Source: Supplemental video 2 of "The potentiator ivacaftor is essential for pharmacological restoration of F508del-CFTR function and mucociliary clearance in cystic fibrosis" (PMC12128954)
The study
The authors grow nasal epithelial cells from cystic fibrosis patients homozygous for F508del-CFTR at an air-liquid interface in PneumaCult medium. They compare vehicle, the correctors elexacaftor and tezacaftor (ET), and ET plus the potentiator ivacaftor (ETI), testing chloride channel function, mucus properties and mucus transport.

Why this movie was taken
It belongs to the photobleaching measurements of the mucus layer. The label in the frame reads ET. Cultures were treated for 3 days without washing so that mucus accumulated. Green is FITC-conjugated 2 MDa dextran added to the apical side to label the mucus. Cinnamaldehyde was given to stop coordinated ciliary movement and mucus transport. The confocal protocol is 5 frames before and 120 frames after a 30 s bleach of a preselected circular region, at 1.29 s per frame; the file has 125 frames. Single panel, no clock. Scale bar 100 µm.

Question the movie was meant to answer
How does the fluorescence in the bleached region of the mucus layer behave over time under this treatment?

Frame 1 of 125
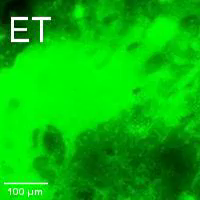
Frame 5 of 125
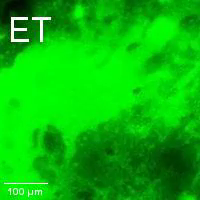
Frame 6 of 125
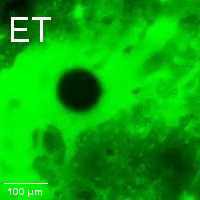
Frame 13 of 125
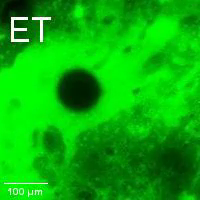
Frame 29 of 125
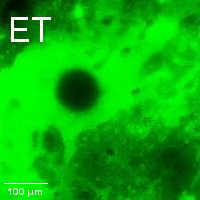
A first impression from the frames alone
Residual creep runs along the mucus streaks and passes bodies that stay fixed. The disc and the small dextran-poor body move the same way, roughly 10 µm and 20-25 µm after the bleach. Their direction is close to the long axis of the elongated body and of the streaks on the adjoining flank. The elongated body lies near the disc rim and hardly moves. The disc marks mucus in the imaged plane, so some mucus seems to slide past objects seen in or near that plane. Inference: the streaks may record the earlier transport axis, and the fixed bodies may be tethered to the epithelium and act as anchors in a gel that still relaxes or is weakly driven with coordinated beating blocked. CF mucus tethered to secretory cells is known from other work. Fixed bodies at a different depth within a thick optical section would look similar.

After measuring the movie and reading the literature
Mucus creeps while neighbouring bodies hardly move
In one movie of a cystic fibrosis airway culture whose cilia were meant to be blocked, part of the mucus crept at about 0.1 µm per second while many dark or bright features beside it hardly moved.

Part of the mucus in this one culture is not still. Cilia were meant to be stopped by cinnamaldehyde so that the bleached spot would refill by diffusion alone. Yet over about 154 s the spot travelled 12 µm down and to the left, and a small dextran-poor body upstream travelled about 21 µm in the same direction. Mucus ahead of the spot darkened and mucus behind it brightened, so bleached material itself moved.

Most other features lagged. Of 19 tracked, 11 moved 2.2 µm or less, 7 moved 2.6-7 µm, and only the small body moved more. The elongated body at the spot's rim moved 1.4 µm once the spot was masked, though its upper arm gave 3.4 µm with a weaker match. The burned-in scale bar stayed put. This is a graded flow; no sharp sliding surface is shown.

The small body kept 0.11-0.17 µm/s and was already moving before the bleach, but covered about twice the expected distance during the bleach gap. The bleach did not start the motion but may have altered it.

Direction fits the first reader's account: motion at 30-31°, streaks at 34-36°. But the field bends downwards along a channel at lower left, and alignment did not repeat in the DMSO or, clearly, the ETI movie. One pool cannot show that streaks record past transport.

Why some bodies stay, and what drives the rest, is untested. They may be cells or debris near the epithelium seen through a thick optical section, or objects tethered in the gel. There is no z-stack, mucin label or recording without cinnamaldehyde. No recoil or stretching tether is visible.

Differential motion is clear in 1 of 3 bleaching movies. DMSO shows none. ETI suggests more (25 µm for the spot, 6 µm for texture), but its surround is clipped and the area ahead of the rim brightened, which speaks for uneven refilling. No treatment trend can be claimed.

The passages I read attribute recovery to diffusion and do not discuss creep. In Figure 4A the dashed circles appear roughly recentred along the drift. Tracking the spot lowers my recovery estimate by about 3 points, so the published contrast survives. Organised flow in cultures and attached airway mucus are known. This is a modest new case, useful mainly as a caution for photobleaching in mucus. A z-stack with beads at several depths, before and after cinnamaldehyde, would decide.

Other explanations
1. Depth: still bodies are cells or debris near the epithelium seen through a thick optical section, with mucus flowing above. About 50%, compatible with the best explanation. For: they move with the background (about 1-2 µm) and the moving body fades. Against: nothing decisive; no z-stack.
2. Molecular tethers hold bodies in the moving gel. About 12%. For: anchoring is described in pig tracheas. Against: no recoil, stretching or strand seen; no mucin label.
3. Stage or whole-field drift: explains only the common 1-2 µm. Under 3% for the main effect.
4. Asymmetric refilling: under 5% in ET; open in ETI.
5. Bleach-induced push or heating: motion predates the bleach, but the doubled gap displacement leaves a transient contribution, or a longer gap, open. About 15% as a contributor.
6. Incomplete ciliary block against passive creep: cannot be separated here.

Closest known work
Nearest opened: PMC5799192 (passages): human airway cultures with local swirls and linear flows tied to ciliary orientation, mucus often turning as a rigid body. Same: organised mucus flow in culture. Differs: active cilia, much faster, rigid motion. What is left as new: slow graded shear in one CF culture under a ciliary block, seen through a bleached disc.
PMC12128954 (source, opened): same movies; no differential creep described.
PMC8620232 (passages): pig trachea bundles move intermittently by attachment and detachment; immobile in CF piglets. Differs: strands, tissue, active cilia.
PMC10661087 (passages): model of strands sticking to goblet-cell threads. Differs: simulation.
PMC9060506 (abstract opening only): CF pig strands make particles recoil; no recoil here.
PMC2705187 (abstract opening only): CFTR correction and mucus transport in CF cultures.

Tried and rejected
- Stage drift as the cause: rejected by still features and the scale bar.
- First result that the elongated body moves 8 µm: rejected after masking the disc; its arm still gives 3.4 µm.
- Recovery asymmetry alone: rejected for ET, not for ETI.
- Large effect of drift on percent recovery: about 3 points only.
- Pre-bleach tracking of the elongated body: failed; the template contained the disc rim.
- Elongated body's axis by structure tensor: failed.
- Image-velocity vectors inside discs: not used; recovering intensity corrupts them.
- Bead-ring speeds: detection unstable.

